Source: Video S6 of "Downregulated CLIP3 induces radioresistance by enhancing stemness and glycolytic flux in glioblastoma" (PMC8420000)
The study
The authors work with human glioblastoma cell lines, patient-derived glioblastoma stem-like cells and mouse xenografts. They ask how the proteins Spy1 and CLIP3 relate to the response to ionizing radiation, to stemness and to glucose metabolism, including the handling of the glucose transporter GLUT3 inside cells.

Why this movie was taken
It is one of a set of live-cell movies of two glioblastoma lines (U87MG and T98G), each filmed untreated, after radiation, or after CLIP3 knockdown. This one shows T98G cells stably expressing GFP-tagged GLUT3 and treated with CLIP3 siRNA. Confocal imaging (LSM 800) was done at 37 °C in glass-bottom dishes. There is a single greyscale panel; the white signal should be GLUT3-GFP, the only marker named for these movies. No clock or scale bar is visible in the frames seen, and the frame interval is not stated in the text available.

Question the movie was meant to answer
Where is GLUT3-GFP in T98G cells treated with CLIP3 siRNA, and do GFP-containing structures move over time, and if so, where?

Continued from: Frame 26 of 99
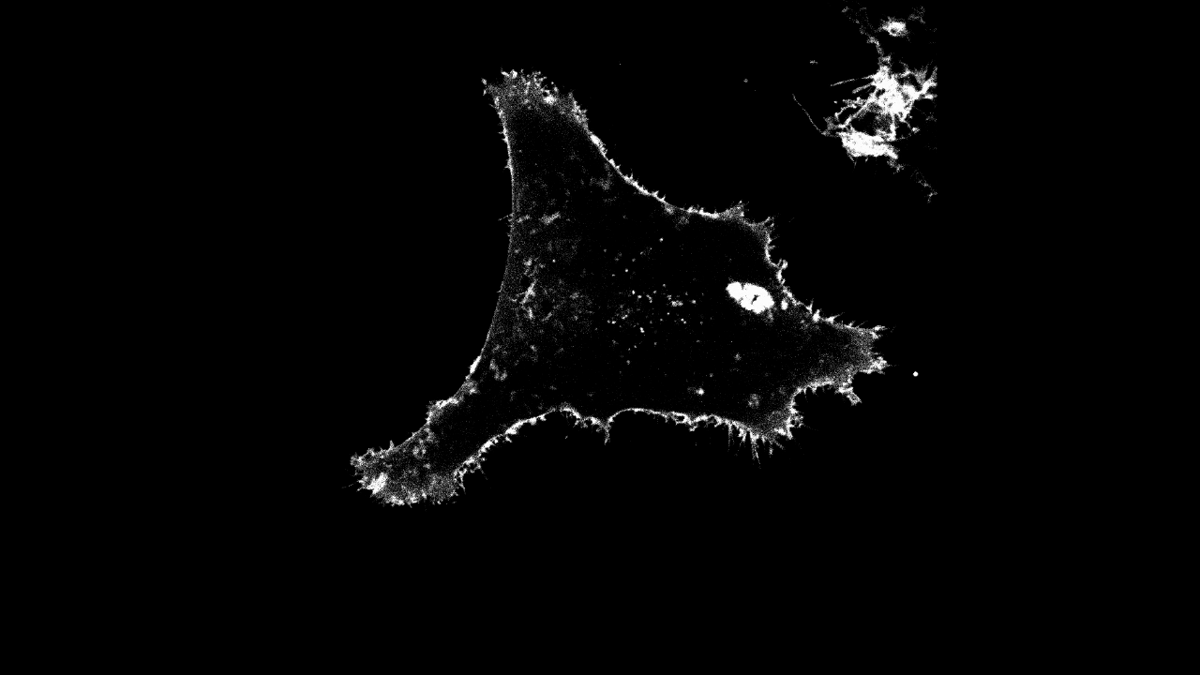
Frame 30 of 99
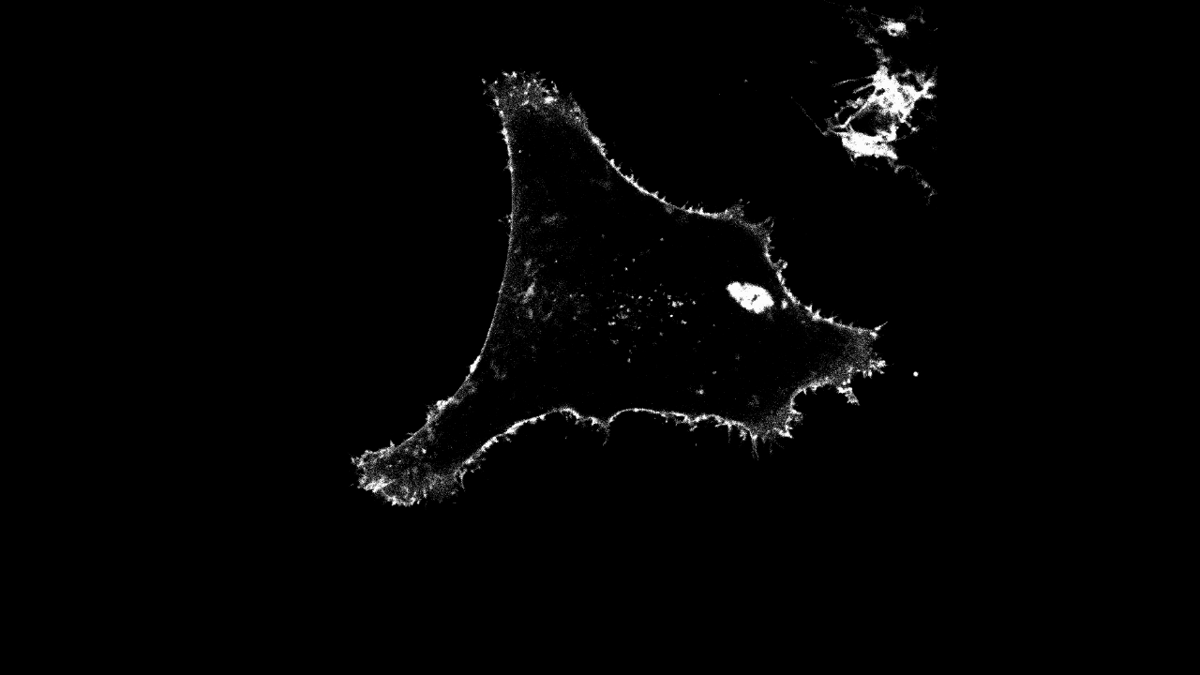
The cell keeps GLUT3 in its surface outline and central puncta while a few compartments travel some distance between them. The punctum that left the row facing the bright mass advances to about 5% of the cell's length from its start by frame 30. The compact compartment near the lower margin has moved about 3% from its frame 16 position, also toward the right-hand protrusion. A third punctum runs toward the base of the upper protrusion over frames 27–30. None reaches the membrane. Such scattered runs amid a steady row look like occasional motor-driven movement of endosomes or vesicles, not a mass flow.

The side streaks fade gradually in place, the fine fibres along the lower margin thin out and the ring-like compartment dims, repeating the section's drift from near-glass membrane and adding no evidence for endocytosis.

In the lower-left protrusion, the GLUT3-rich patch loosens into small streaks by frame 30, favouring a changing membrane fold over a stable store, though focus contributes. The neighbour's long fibre nearly vanishes, reappears straighter, then fades again, consistent with swinging through the section.

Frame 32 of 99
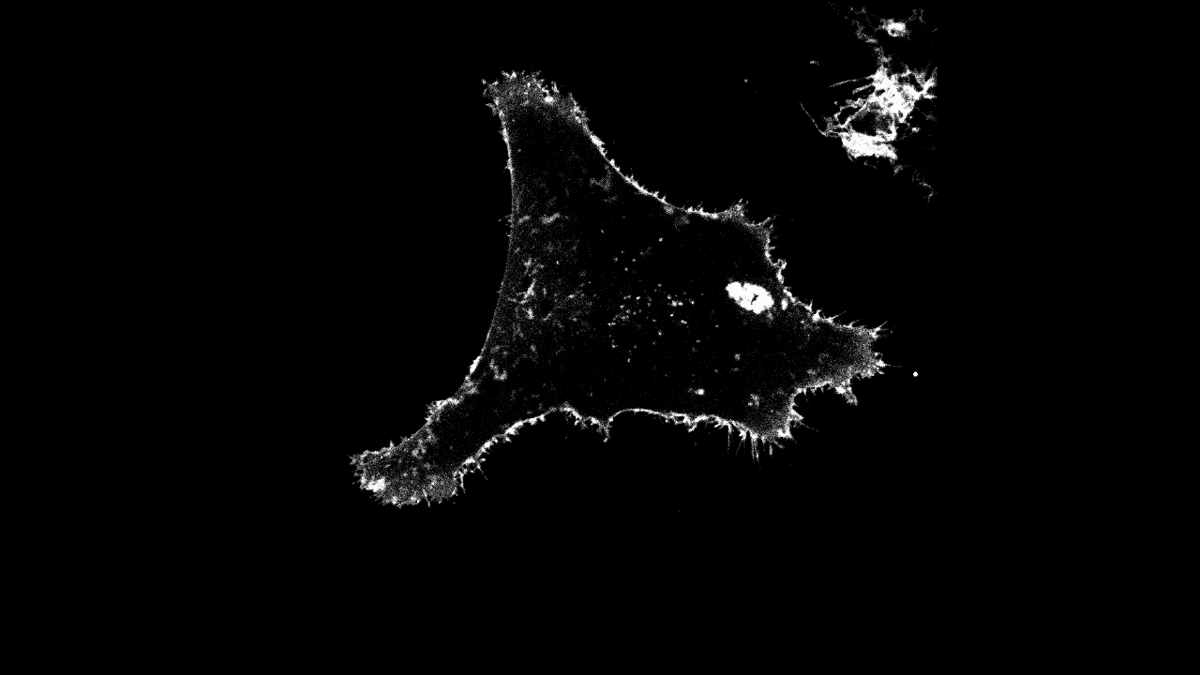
The cell again shows near-glass surface GLUT3 without any visible delivery from inside. The side streaks return in their earlier pattern, and fibres lengthen together along the lower margin and around the right-hand protrusion. This recovery builds over two steps rather than one jump, which fits slow focus drift. The ring-like and broad compartments near the lower margin sharpen in place.

The row of puncta facing the bright mass holds position, while the travelling compartments stay away from where they began. The compact one lies further still from its broad partner, the one that left the row pauses beyond it, and the one near the upper protrusion advances slightly more. They remain inside the cell, so these are short excursions of probable endosomes or vesicles without visible fusion at the surface.

In the lower-left protrusion, the GLUT3-rich patch is compact and bright again in its old place. Its loosening at frame 30 therefore probably owed more to focus than I allowed, and gives only weak support for a remodelling fold.

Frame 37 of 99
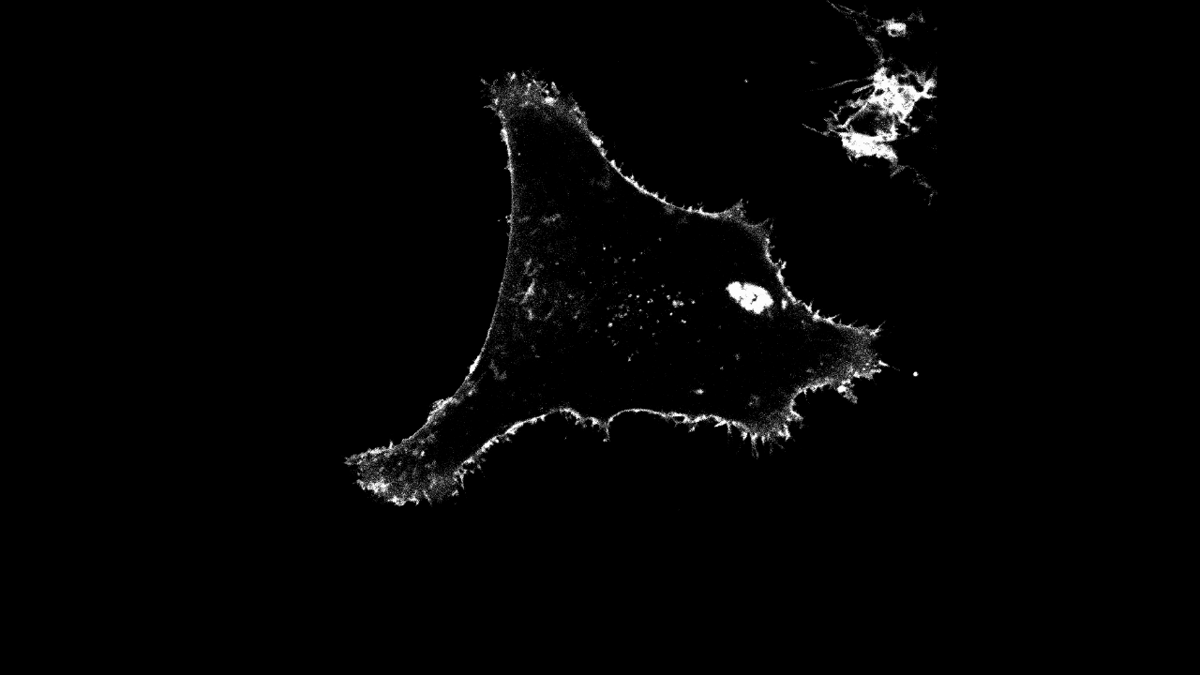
The cell still holds GLUT3 in its surface outline and central puncta, with a few compartments moving between them. The side streaks, lower-margin fibres and ring-like compartment fade gradually together, repeating the drift away from near-glass membrane. The row facing the bright mass keeps its arrangement. The compact compartment dims at frames 33–34, then reappears further along the same path, now about 4% of the cell's length from its frame 16 position. A punctum at the upper side of the cluster moves out toward the upper protrusion by about 2%. Neither reaches the edge, which suits endosomes making short excursions.

Some protrusion edges change against the general fade. At the lower-left tip, a fine fibre is longest at frame 35 and then shortens, while the compact GLUT3-rich patch spreads into an irregular band along the margin. A spike at the right-hand tip persists as other fibres dim. Focus alone explains these less well, so they probably reflect filopodia and membrane folds remodelling, carrying GLUT3 already at the surface. The neighbour's long fibre swings to a new angle, again suggesting a flexible filopodium or retraction fibre.

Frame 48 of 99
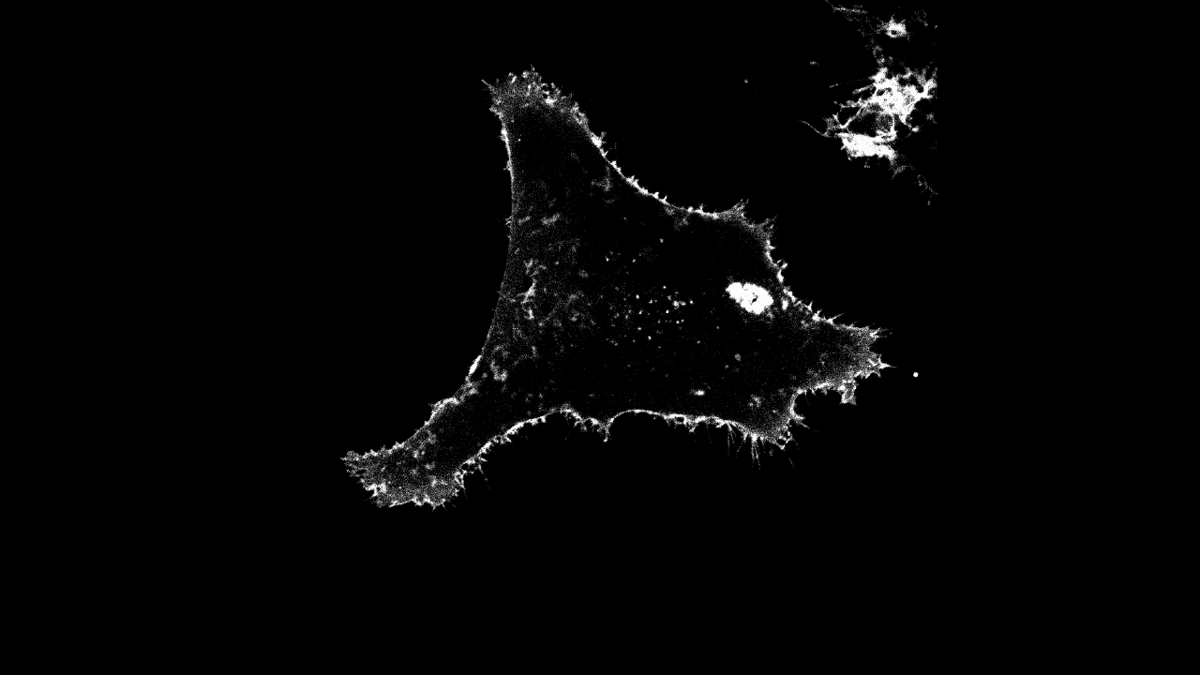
The cell keeps its GLUT3 in the surface outline and central puncta over this longer stretch, while single compartments go out and come back. The punctum that had moved toward the upper protrusion turns at about frame 40 and retraces its path by frame 44. The compact compartment goes on toward the right-hand protrusion until frame 47, about 6% of the cell's length from its frame 16 position, then slips back slightly. Reversals without arrival at the membrane fit endosomes moving both ways along tracks, with no visible delivery. The row facing the bright mass holds position.

The side streaks and protrusion haze recover gradually from frame 45 and the lower-margin fibres lengthen, as focus returns toward near-glass membrane.

The edge is more active. A small GLUT3-bearing flap below the right-hand protrusion rounds up into a loop at 43–46, then becomes a larger, angular projection, and the lower-left band breaks into a spikier margin. Focus contributes, but the flap's shape change suggests local actin-driven membrane remodelling. The neighbour's long fibre is full length at 42–44, short at 45–46, long at 47 and short at 48, so it swings through the section.

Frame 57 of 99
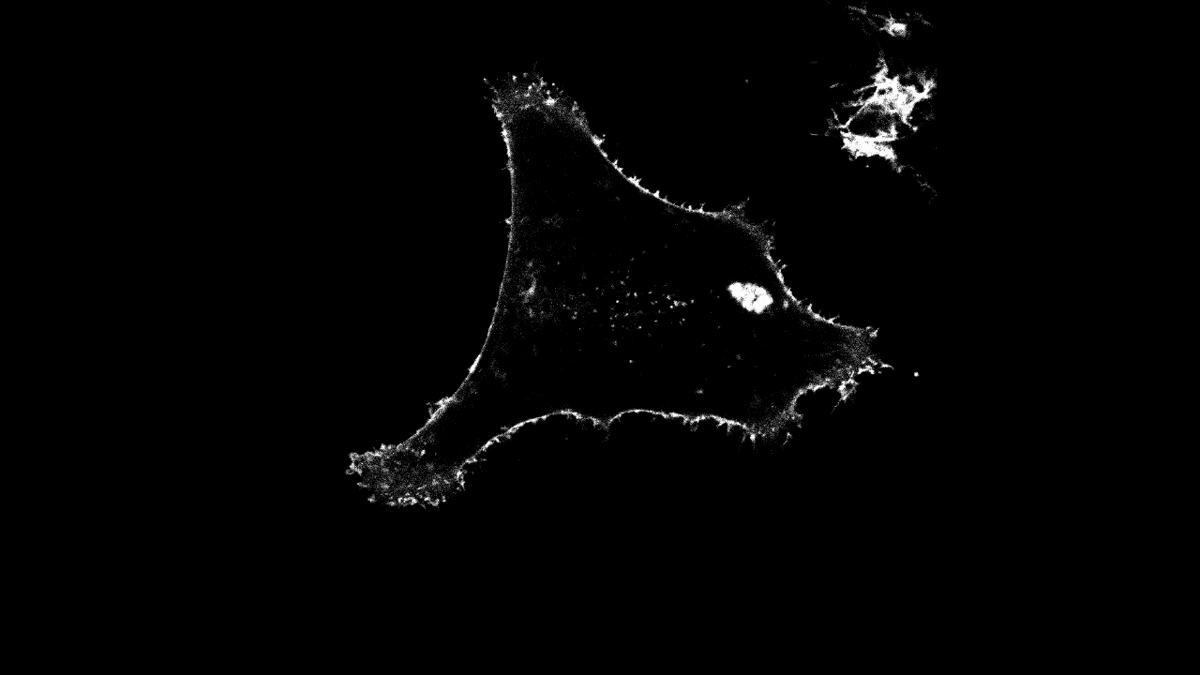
The cell holds its GLUT3 fairly steady to frame 54, then loses near-glass surface signal by frame 57 without visible internalisation. The side streaks, the protrusion haze, the lower-margin fibres, the ring-like compartment and the broad compartment near that margin all weaken together. Fewer central puncta are visible too, though those left stand out against a darker surround. With no build-up beneath the edge, this again fits the section moving higher.

The steady stretch is the fairest test of traffic so far. The row of puncta facing the bright mass keeps its place, and several neighbours shift by a few per cent of the cell's length. The compact compartment wanders back and forth, and the punctum that left the row now rests far from it. Nothing is seen to reach the edge, although fast vesicles could be missed between frames.

The flap below the right-hand protrusion puts out a thin trailing spike, visible from about frame 51 and longer by 55–57, and a hole opens within it by 56. Because both start before the main focus drop, local actin-driven remodelling is likely. The curled, beaded lower-left margin at frame 57 is harder to separate from a higher view of existing folds.

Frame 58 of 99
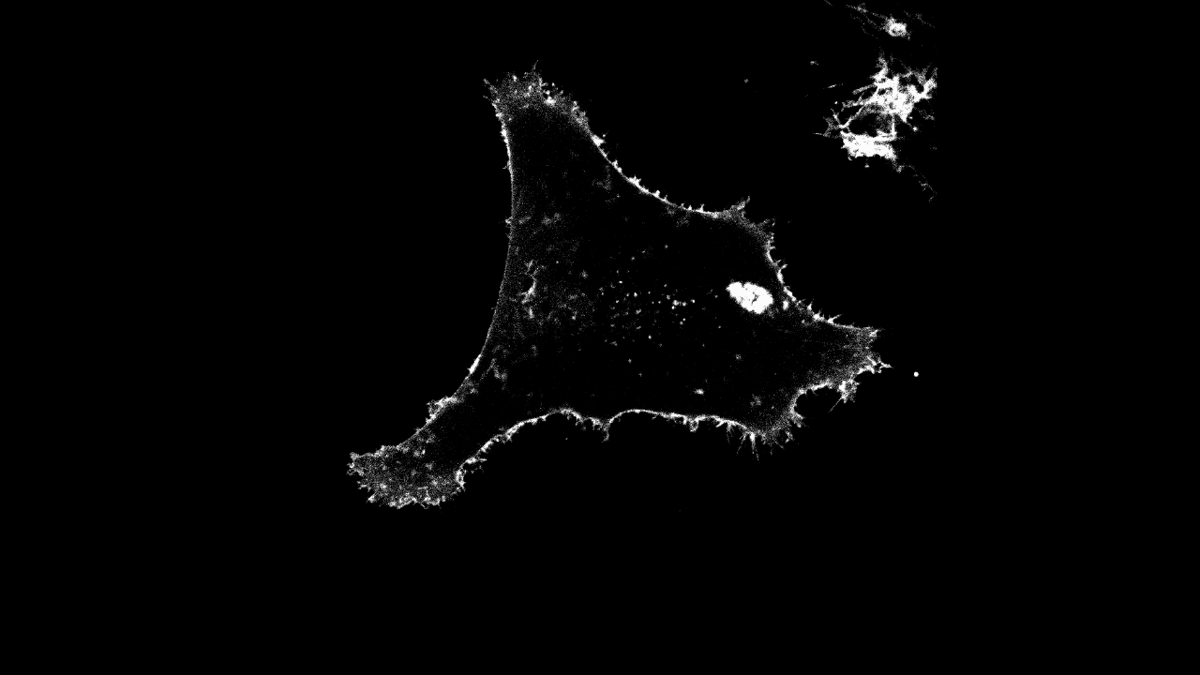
The cell regains part of its near-glass surface GLUT3 in one step, again without visible delivery from inside. The side streaks return in their old pattern, haze fills the right-hand protrusions, lower-margin fibres lengthen together, and the broad and ring-like compartments near that margin strengthen in place. Such a widespread, simultaneous recovery fits the section moving back down rather than exocytosis.

The central puncta return in greater number as this membrane comes back, so the section probably lies at an intermediate depth. The row facing the bright mass keeps its arrangement. Other puncta brighten or dim close to their previous positions, and none makes a run to the edge in this single step.

The flap below the right-hand protrusion keeps its trailing spike while its loop partly fills in, so the spike is a real process and the size of the hole owed something to focus. The lower-left margin loses some of its beaded look as haze returns, so its ruffle-like appearance at frame 57 probably owed much to a higher view of existing folds.

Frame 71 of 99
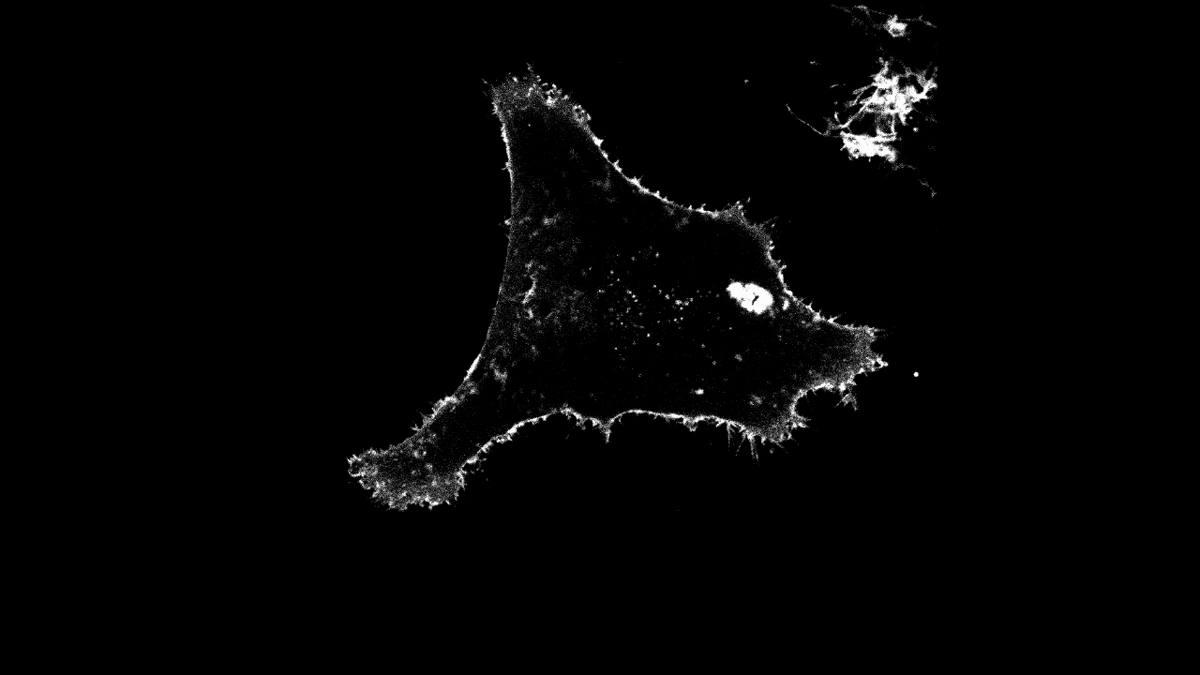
The cell's edge membrane remodels while most of its GLUT3 stays in the same two pools. The side streaks, protrusion haze and lower-margin fibres stay low, with brief partial recoveries, until they return sharply in place at frames 67–68 and then fade slowly, again best explained by focus.

Small loops now line the shoulder of the upper protrusion and the lower-left tip, even when near-glass haze is present. A higher optical section alone therefore does not account for these curled edges. They are probably actin-driven ruffles carrying surface GLUT3; some could close into macropinosomes, but no closure or inward movement is visible. The fold along the lower-left flank also flattens against the edge, and the flap below the right-hand protrusion thins to a branched remnant.

The row of puncta facing the bright mass remains in place. The punctum that left it earlier moves on from about frame 64, reaching roughly 9% of the cell's length from its starting point by frame 71, still short of the right-hand membrane. The bright mass keeps its position, but its dark internal gap becomes clearer, suggesting an uneven or folded structure.

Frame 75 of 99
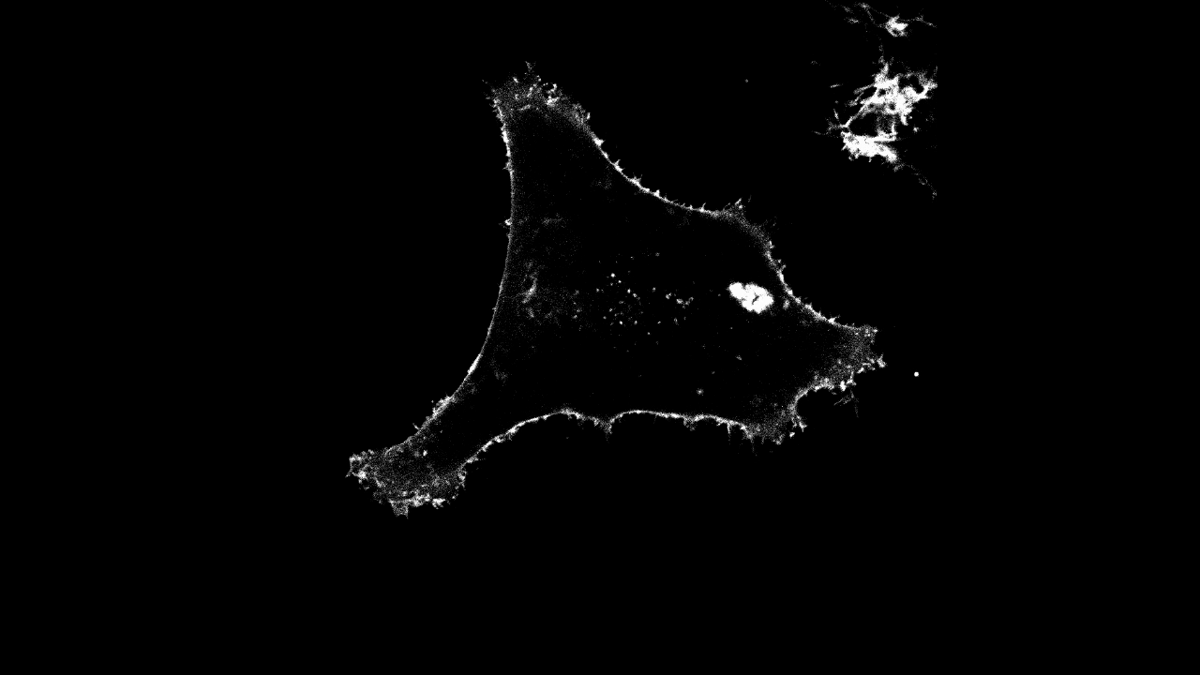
The cell keeps the bulk of its GLUT3 in the surface outline and central puncta, while its edge goes on remodelling. Through frame 74 the near-glass membrane fades only slowly; at frame 75 the side streaks, lower-margin fibres, ring-like compartment and broad compartment near that margin dim together, again fitting a focus shift rather than internalisation.

During the steadier frames, the row of puncta facing the bright mass stays put and its neighbours shift or brighten only locally. The punctum that had travelled furthest toward the right-hand protrusion pauses there, with no fusion at the membrane visible. Pauses between runs are usual for endosomes.

At the lower-left protrusion, a small flap begins to bulge beyond the margin at frames 72–73 and projects clearly by 74–75, with a bright band behind it from about frame 73. Because this starts before the focus drop, it is probably a local actin-driven lamella with a membrane fold at its base. The upper protrusion's loops become less distinct, with no visible closure into macropinosomes. The neighbour's long fibre shortens progressively, by retraction or, as before, by tilting out of the section.

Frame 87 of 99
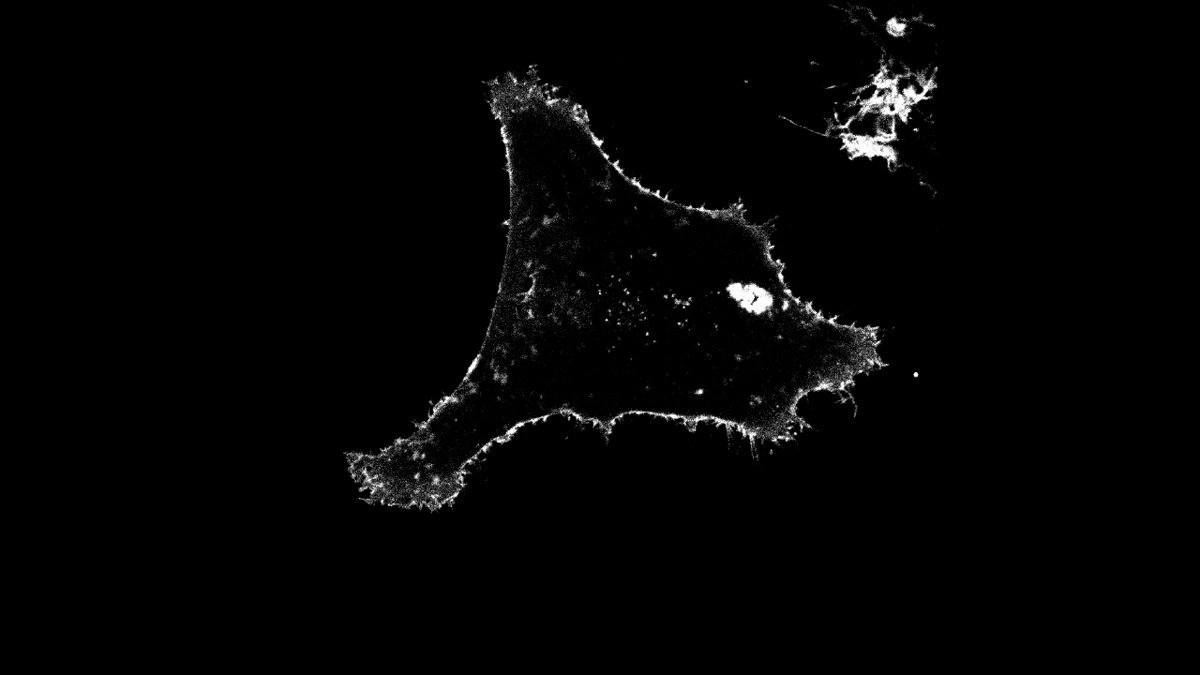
The cell shows no visible transfer of GLUT3 between surface and interior, but a compartment that had moved outward now comes back. The punctum that left the row facing the bright mass retreats from its furthest point from about frame 77 and has covered about 3% of the cell's length by frame 87. Outward and return movement suits an endosome shuttling along tracks and not a carrier committed to the surface. The row itself holds position.

The side streaks, protrusion haze and lower-margin fibres flicker on alternate frames until about 82, fade, and jump back at 87, with the broad and ring-like compartments following in place. Such quick reversals fit unstable focus better than exocytosis.

The edge changes more locally. The lower-left flap is longest at 75–77 and lost by about frame 81, leaving a more even, finely spiked margin, so that advance was short-lived. Below the right-hand protrusion, the flap remnant is now a curved, branched fibre joined to the margin.

The neighbour's long fibre comes and goes, and is long again at 86–87. This weakens permanent retraction at frame 75 and favours tilting in and out of the section.

